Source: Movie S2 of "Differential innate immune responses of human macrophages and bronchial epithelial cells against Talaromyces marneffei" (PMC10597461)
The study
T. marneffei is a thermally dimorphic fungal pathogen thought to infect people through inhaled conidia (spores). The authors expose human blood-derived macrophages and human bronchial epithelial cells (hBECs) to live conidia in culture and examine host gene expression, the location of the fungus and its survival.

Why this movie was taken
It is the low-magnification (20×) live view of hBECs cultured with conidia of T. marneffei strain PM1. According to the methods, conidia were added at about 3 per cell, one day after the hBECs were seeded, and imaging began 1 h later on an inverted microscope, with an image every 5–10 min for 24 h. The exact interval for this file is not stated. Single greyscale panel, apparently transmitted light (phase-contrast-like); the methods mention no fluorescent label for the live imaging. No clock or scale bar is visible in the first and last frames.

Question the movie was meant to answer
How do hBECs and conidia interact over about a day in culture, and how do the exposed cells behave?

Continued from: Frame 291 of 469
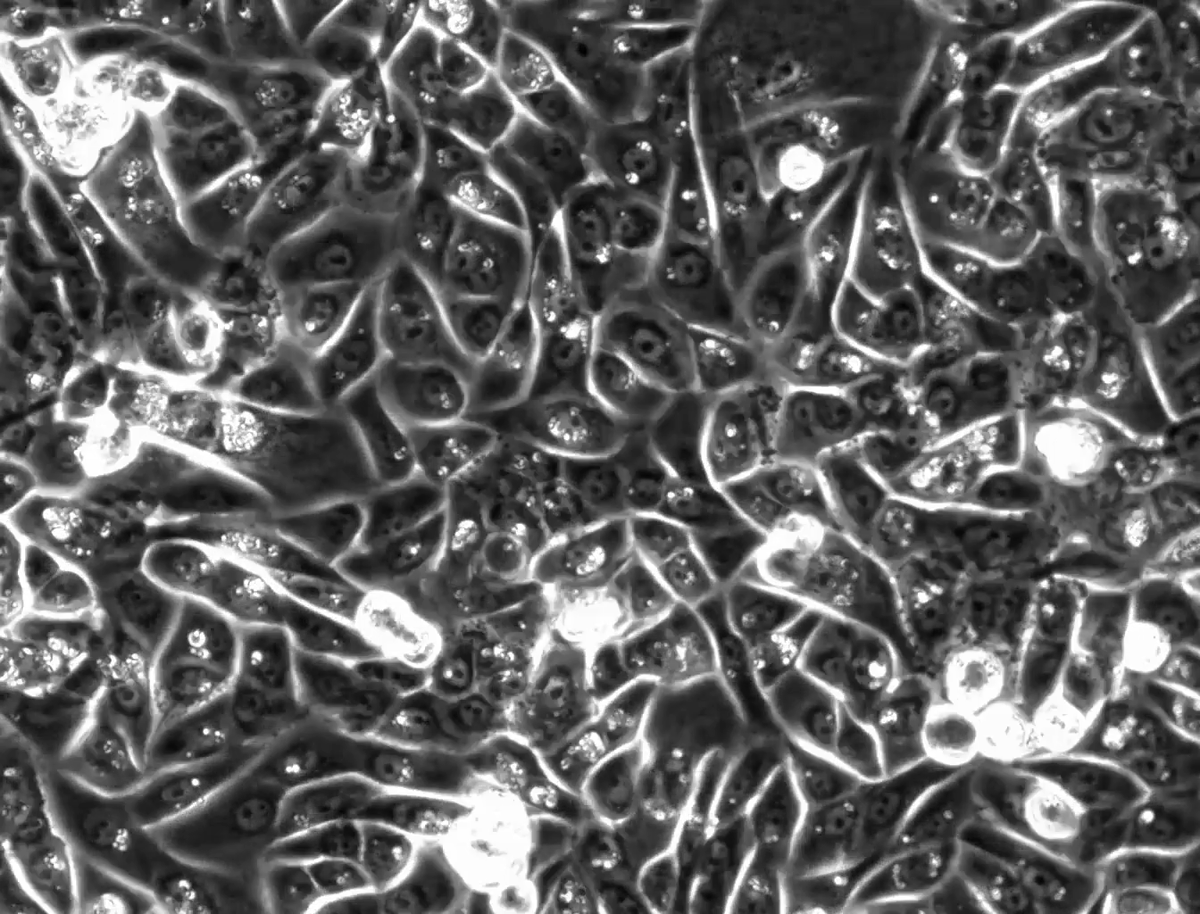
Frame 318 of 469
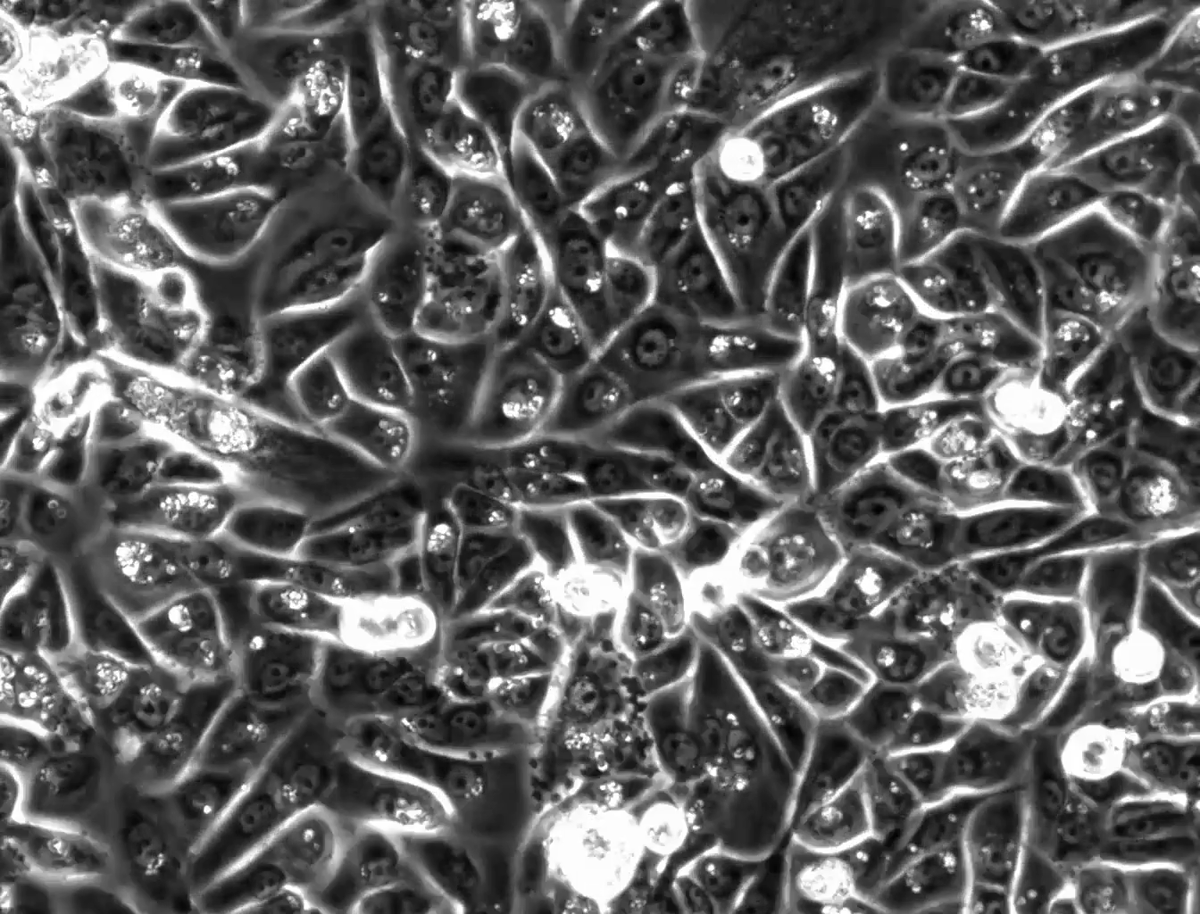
The newly divided cell right of the central bright aggregate does not re-spread normally. One daughter becomes a bright rounded body at the tip of its granule-rich neighbour; the other loses its separate outline against that neighbour. The neighbour contracts into a bright-edged spindle, then broadens into a polygon, and a round, ring-like inclusion now lies beside its granules. This resembles the earlier pair beside the large thin cell and suggests that a daughter was taken in, though overlap or a new vacuole could look alike. Bronchial epithelial cells can enter neighbours during or shortly after mitosis (PMC5505699, under Cdc42 depletion); whether that happens here is a guess. The neighbour's contraction and renewed spreading show that it survives.

The lower-right chain breaks up. Its dark-centred member loses its roundness and appears to flatten into the sheet, while another sphere drifts away, so the chain included viable cells. Nearby, a very thin cell broadens around its granules as narrow neighbours withdraw.

Beside the lower-centre aggregate, a compact vesicle-rich cell opens into a dark-vesicled patch around a visible nucleus, probably blebbing during re-spreading. The fan-shaped cell keeps its two granule clusters, and conidia-like dots still show no germ tubes.

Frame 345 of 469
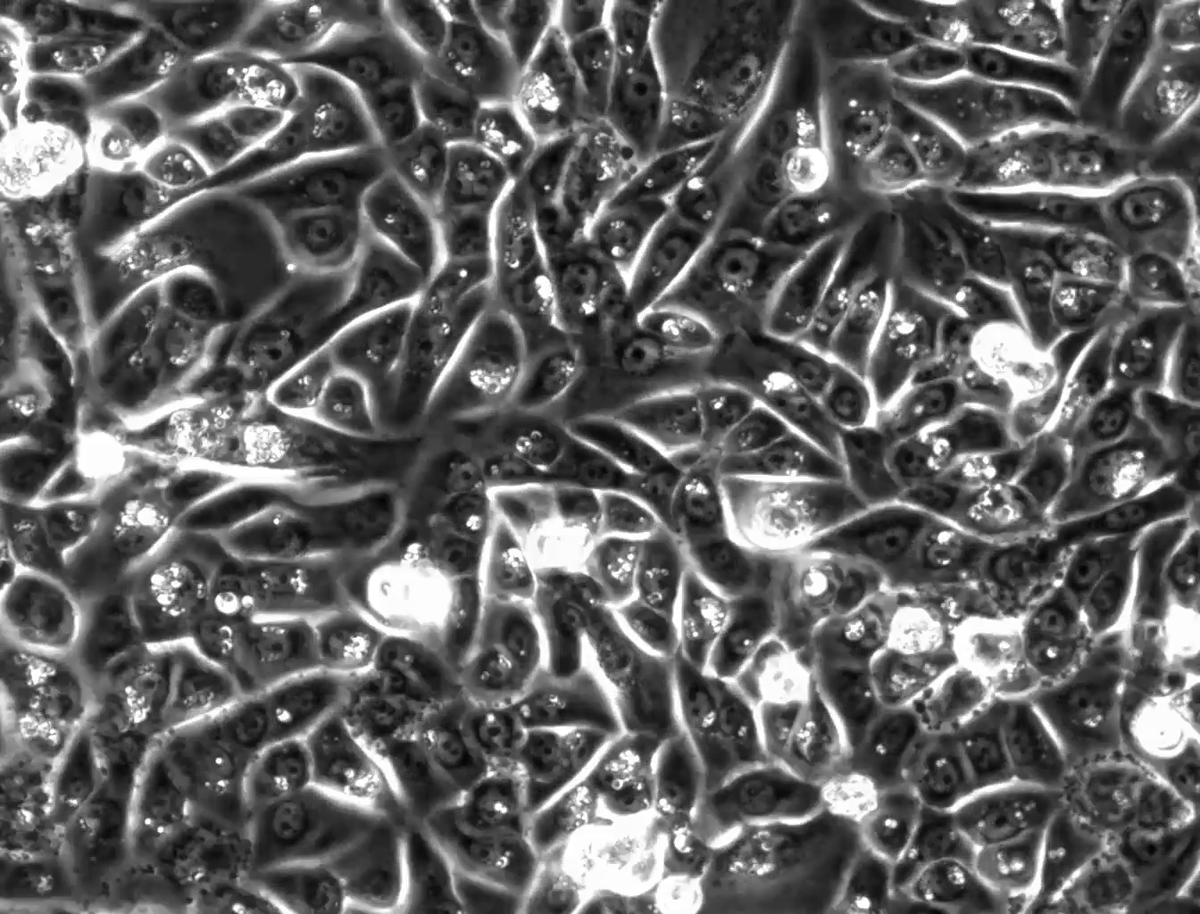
The epithelium keeps resolving vesicled sites while raising new ones. At the lower centre, the dark vesicles thin out around the nucleus and smooth-edged polygonal cells take over the site, again favouring reversible blebbing or fluid pockets over lysis. Fresh patches come and go beneath the two-lobed body left of centre, and a vesicle ring forms at the lower right with no division seen there.

The bright body at the tip of the inclusion-carrying cell now separates and moves away below, still rounded, while that cell arches up with its inclusions. The body is probably the free daughter of the earlier division, which has not regained firm adhesion. The two-lobed body switches between elongated and round without dividing, as a loosely held cell tumbling would.

The central bright aggregate compacts and then dims over vesicles, so partial re-spreading or degeneration remains open. Toward the upper right, elongated cells come to converge on one point, suggesting local contraction. In the upper left, a broad, organelle-poor lamella opens. Conidia-like clusters stay compact, without visible germ tubes.

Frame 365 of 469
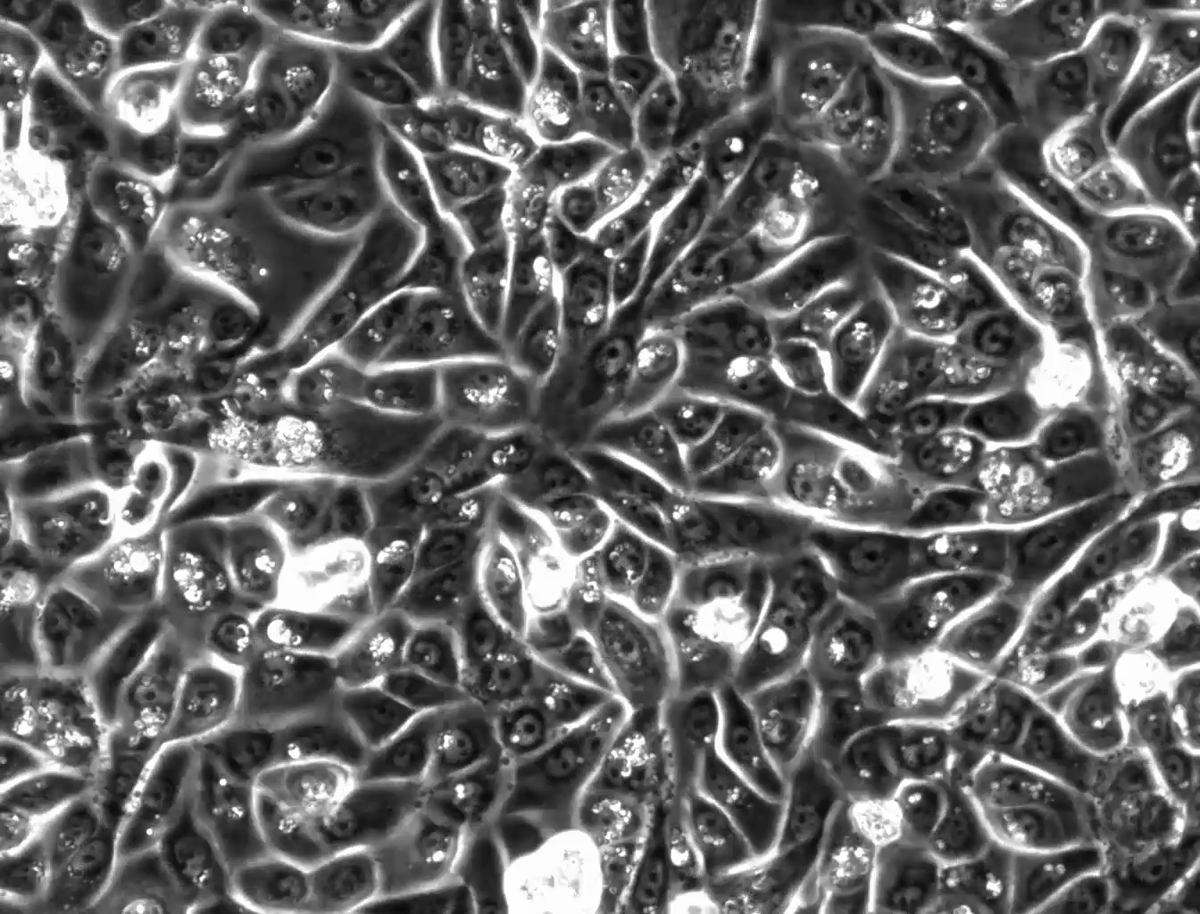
The epithelium is pulling neighbours into shared tension patterns. Near the centre of the sheet, slender cells turn to point at one dark node, forming a rosette, and cells to its right line up along a long, continuous boundary. Actomyosin contraction passed through cell contacts probably drives both, though crowding could contribute.

Arched cells are relaxing at the same time. The inclusion-carrying survivor right of the central aggregate loses its bright rim and flattens, its granules and a large oval inclusion (a vacuole or an engulfed cell) now plain, so its arching was again reversible. To its lower right, dark vesicles clear around nuclei and one bright-rimmed neighbour re-spreads, while a compact granular body remains.

The bright sphere at the fan-shaped cell's tip dims into a dark-centred figure-eight; late division is likely, but constricted re-spreading is possible. Two conidia-like clusters toward the right draw together into one larger cluster of round bodies; regrouping or swelling vesicles could mimic fungal growth. No germ tubes are visible.

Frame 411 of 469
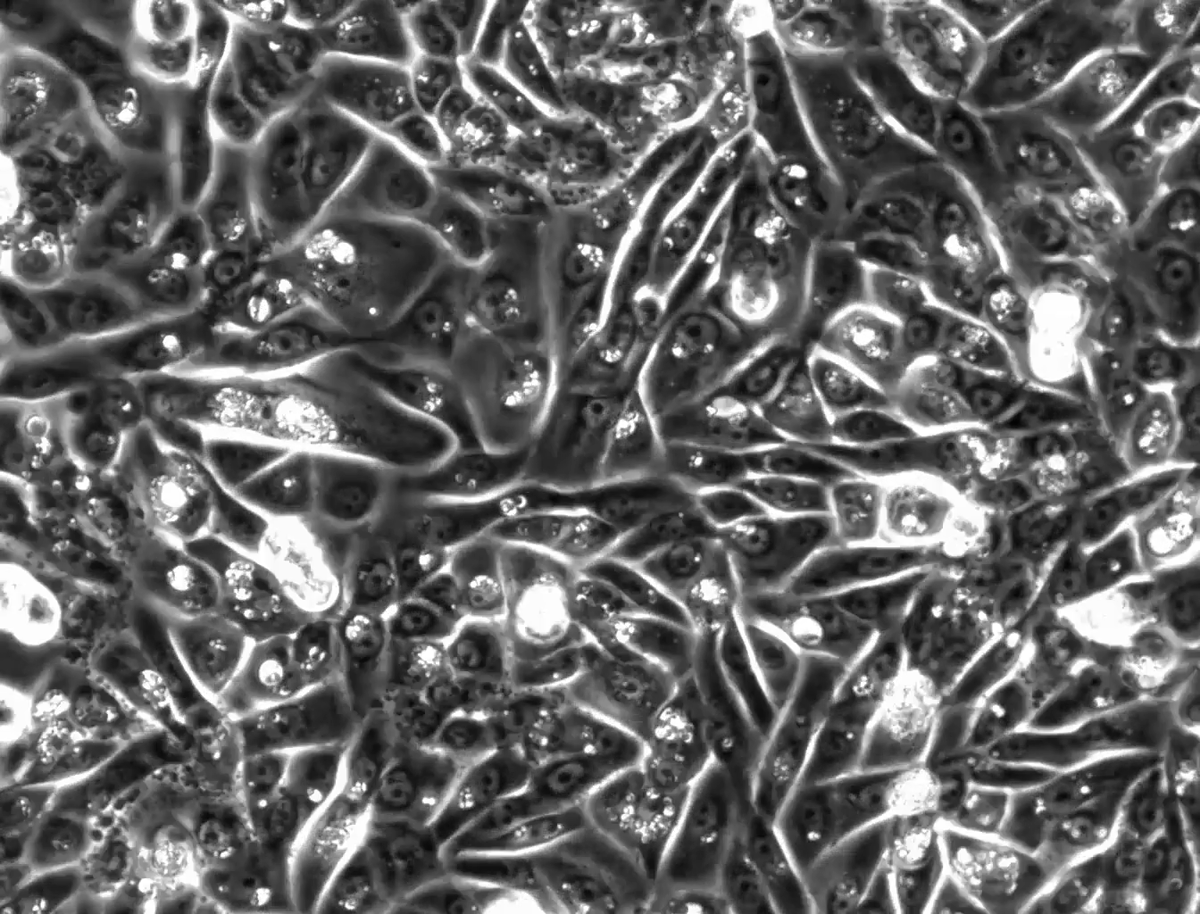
The epithelium resolves the rosette within the first part of this interval. Its dark node opens, and the converging cells become a row of slender cells standing on a long transverse boundary that persists as neighbours align along it. Contractile tension has probably been redistributed along shared junctions, allowing neighbour exchange. Farther up, other slender cells begin to lean toward one point at the top of the sheet.

At the fan-shaped cell's tip, the figure-eight resolves into two small cells that flatten beside a vesicled patch. This supports a late division, although two rounded cells already joined would look similar.

Right of centre, the inclusion-carrying cell contracts again, so its flattening was temporary. Its ring-like inclusion persists for much of the interval, reaches the bright-rimmed edge, then loses its outline. A granular bright lump ends up at the cell's tip, where a bright body of the neighbouring cell has also arrived, so expulsion and overlap cannot be told apart.

The larger conidia-like cluster nearby breaks back into separate groups, so its earlier enlargement now looks like regrouping rather than fungal growth. No germ tubes are visible. A dark-vesicled patch beneath the central bright sphere appears and largely clears, while one at the top of the sheet persists, so recovery there remains unproven.

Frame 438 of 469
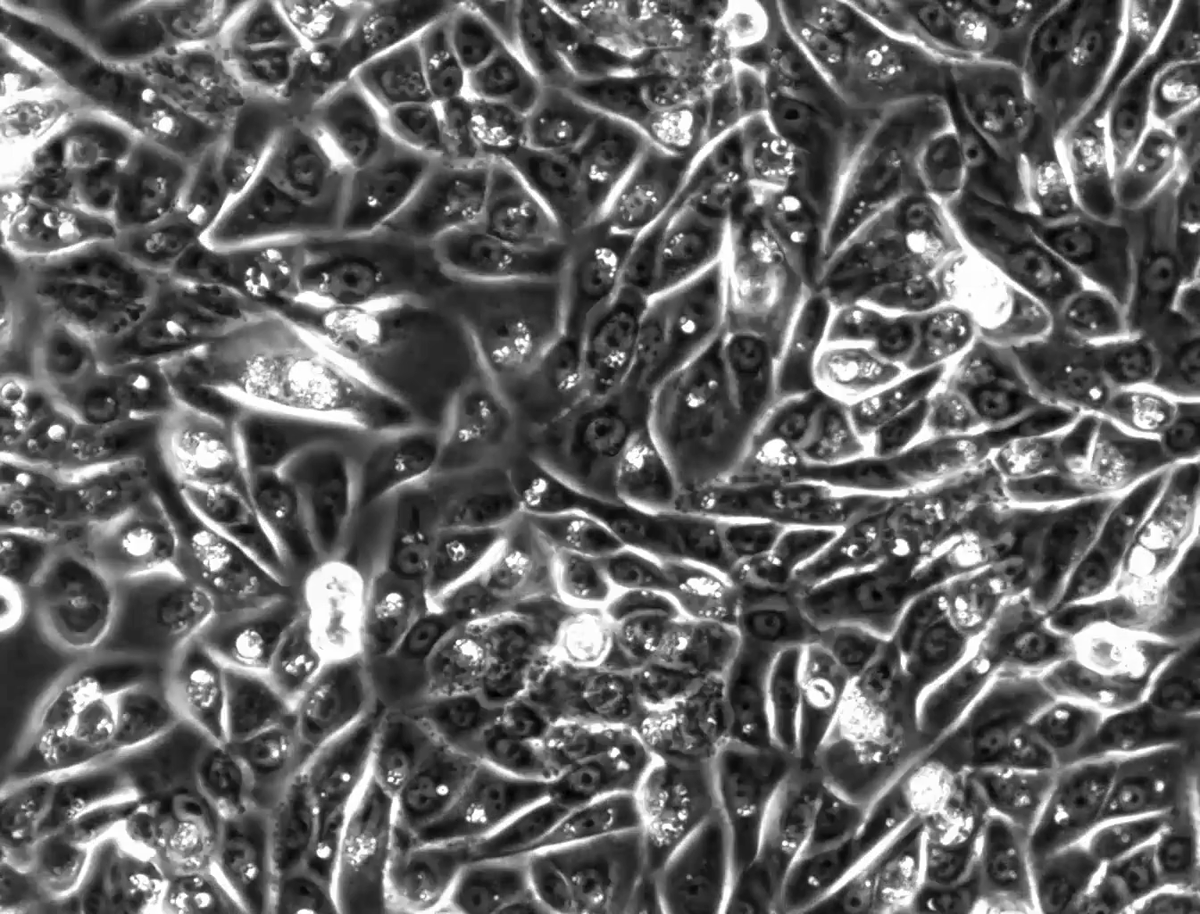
The epithelium is letting contracted cells down again and clearing its older vesicled sites. The inclusion-carrying cell right of centre loses its bright rim and stretches into a flat cell among elongated neighbours, its second re-spreading. The lump at its tip dims and breaks into small bright bodies, so expulsion is still undecided. Below it, a bright mass becomes a dark-centred sphere, then an oval with tapering edges; no division is seen, so re-spreading is likelier.

The vesicled patch at the top of the sheet gives way to smooth-edged polygons, supplying the recovery I called unproven. At the left margin, a thin cell with a clear nucleus spreads where vesicles lay. New vesicles arise beneath the central bright sphere.

Around the two-lobed body left of centre, slender cells become arranged radially, as if pulled inward or squeezing out a loosely held body; neither is proven. The fan-shaped cell contracts and its two granule clusters merge, probably through regrouping. No germ tubes are visible.

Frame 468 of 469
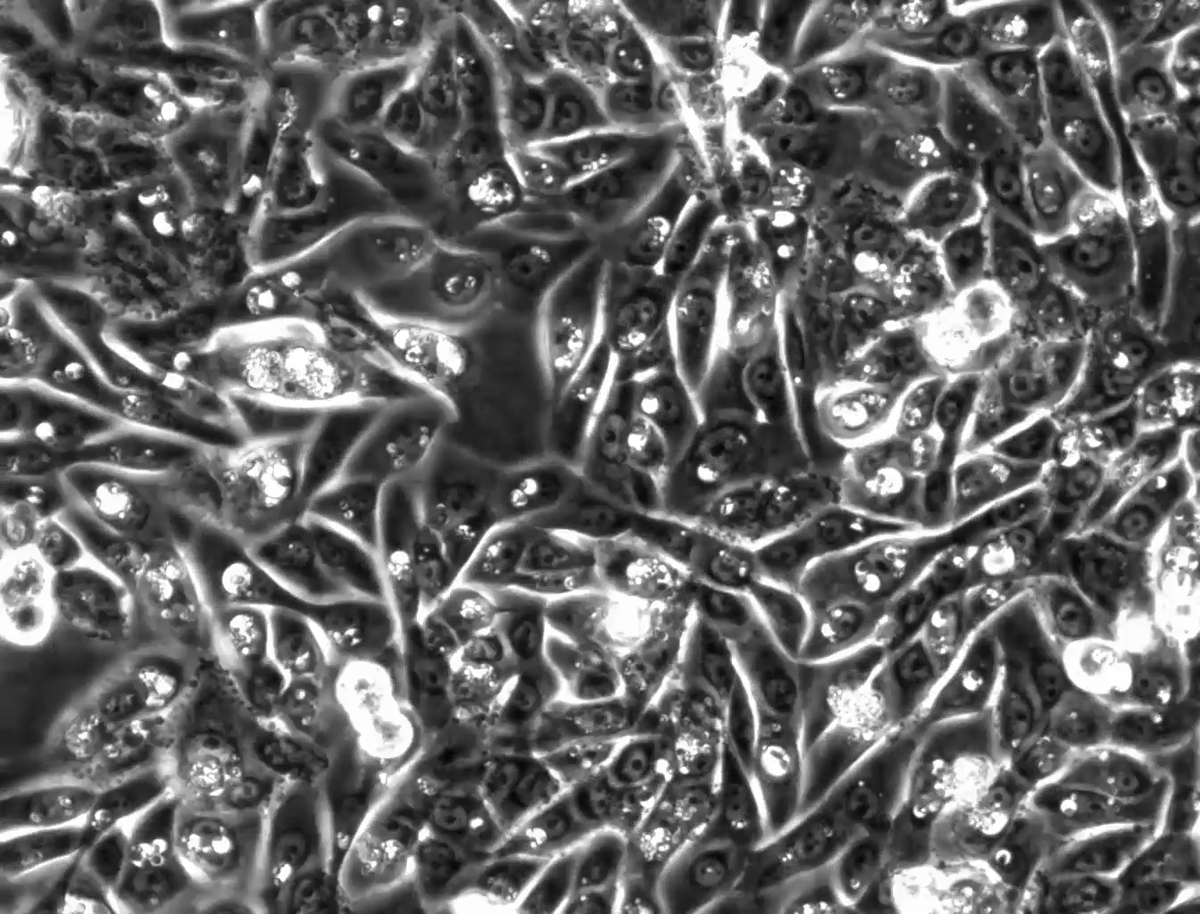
The epithelium relaxes one focus of tension and tightens another. As the two-lobed body left of centre slides away, the slender cells around it lose their radial order and become ordinary spindles and polygons. The body stays on the sheet, so it is probably carried passively, and extrusion is still unproven. Farther up, slender cells that were already leaning toward a bright body at the top now meet at a bright, vesicle-speckled junction below it, which probably reflects local contraction.

Below the fan-shaped cell, an inclusion-rich cell rounds up with curved bright edges, then flattens as dark vesicles appear beside it, again favouring reversible blebbing over lysis. Smooth-edged cells replace the vesicles beneath the central bright body, while upper-left patches remain.

The fan-shaped cell's merged cluster now shows several rounded groups, and large bright bodies are common in other cells, so regrouping, swollen vesicles and fungal growth still compete. Conidia-like bodies end mostly perinuclear, with no germ tubes visible. The sheet thus stays largely intact and motile while carrying them, though phase contrast cannot establish spore killing or survival.

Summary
Bronchial epithelial cells form an adherent but fluid sheet: probably, actomyosin contraction and adhesion turnover let them crawl, exchange neighbours and divide without dispersing. I give times as frames. The file holds 141 distinct images, each repeated for three or four frames; at the stated 10 min per image that is about 23 h.

At frame 1, the nearly confluent cells carry mostly scattered conidia-like dots. By frame 105, many dots lie in perinuclear groups that travel with their cells, probably after uptake and inward transport. Divisions recur from about frame 48 to 231, with a burst near 158–178; another is clear at frame 288 and a last one probable near 368. Many daughters flatten, but some stay rounded. Dark-vesicled patches repeatedly appear and clear. Rounded, probably dying or loosely attached cells collect into shifting clumps, yet some re-spread, including one that stayed round from about frame 111 to 181.

Cells converge on shared points near frames 345, 365, 438 and 468, and many look more elongated by the end. Conidia-like clusters become coarser and brighter, mostly after frame 360 and more than my stepwise notes conveyed, but show no germ tubes.

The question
The movie answers partly. Exposed cells clearly keep moving, dividing (frames 48–65, 98–111, 158–178, 211–231, 288) and covering most of the field through frame 468, so there is no wholesale destruction. Conidia-like bodies remain associated with cells, shifting from scattered dots (frame 1) to perinuclear clusters (frames 105, 318, 468). This supports firm attachment and probably uptake. The study's three-dimensional movie also places fluorescent conidia against nuclei, though without a membrane label. In other work, human airway epithelial cells take up *Aspergillus* conidia through Arp2/3-driven actin (PMC6375057).

The movie does not prove internalization, because phase contrast gives no reliable depth. Nor does it show spore killing, survival or yeast growth: the coarser late clusters could be grouped spores, enlarged fungi or host vesicles. Without an unexposed control, death, blebbing and elongation cannot be attributed to the fungus.

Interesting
1. Perinuclear bodies coarsen late. Large compact bright bodies number roughly 12–18 per field in images sampled between frames 81 and 215 and 68 at frame 468, though focus affects such counts. Conidia could be swelling, converting to yeast or gathering in fused phagolysosomes. In the 40× movie, three free conidia enlarge only slightly and show no germ tubes, while in one cell a refractile body grows well beyond spore size beside still-round conidia; that cell then divides and shares its cargo. Host vacuoles are therefore a strong alternative to growth. Fluorescent conidia, LAMP1 staining, an external-spore label and killed-spore controls would separate these.

2. Dark-vesicled patches often resolve into smooth-edged cells with visible nuclei. Some follow division (frames 158–171, 225–241), suggesting blebbing during re-spreading; others may be fluid pockets or vacuoles. Reversibility is well supported, the mechanism is not. Membrane and actin reporters, extracellular dye and myosin inhibition would test it, with unexposed cells for comparison.

3. Twice, a division beside a granule-rich cell is followed by round inclusions in that neighbour (frames 161–211 and 288–321). This could be cell-in-cell entry after mitosis, known in human bronchial 16HBE cells lacking Cdc42 (PMC5505699), or mere overlap. I am confident of the sequence, unsure of engulfment. Differently labelled cell mixtures and confocal stacks would settle it.

4. A few cells spread exceptionally thin, then contract and re-spread; the large central cell does so across frames 81–151. They could be senescent, polyploid or squamous-like, but this is a guess. DNA-content measurement, senescence assays and keratin or involucrin staining could distinguish them.

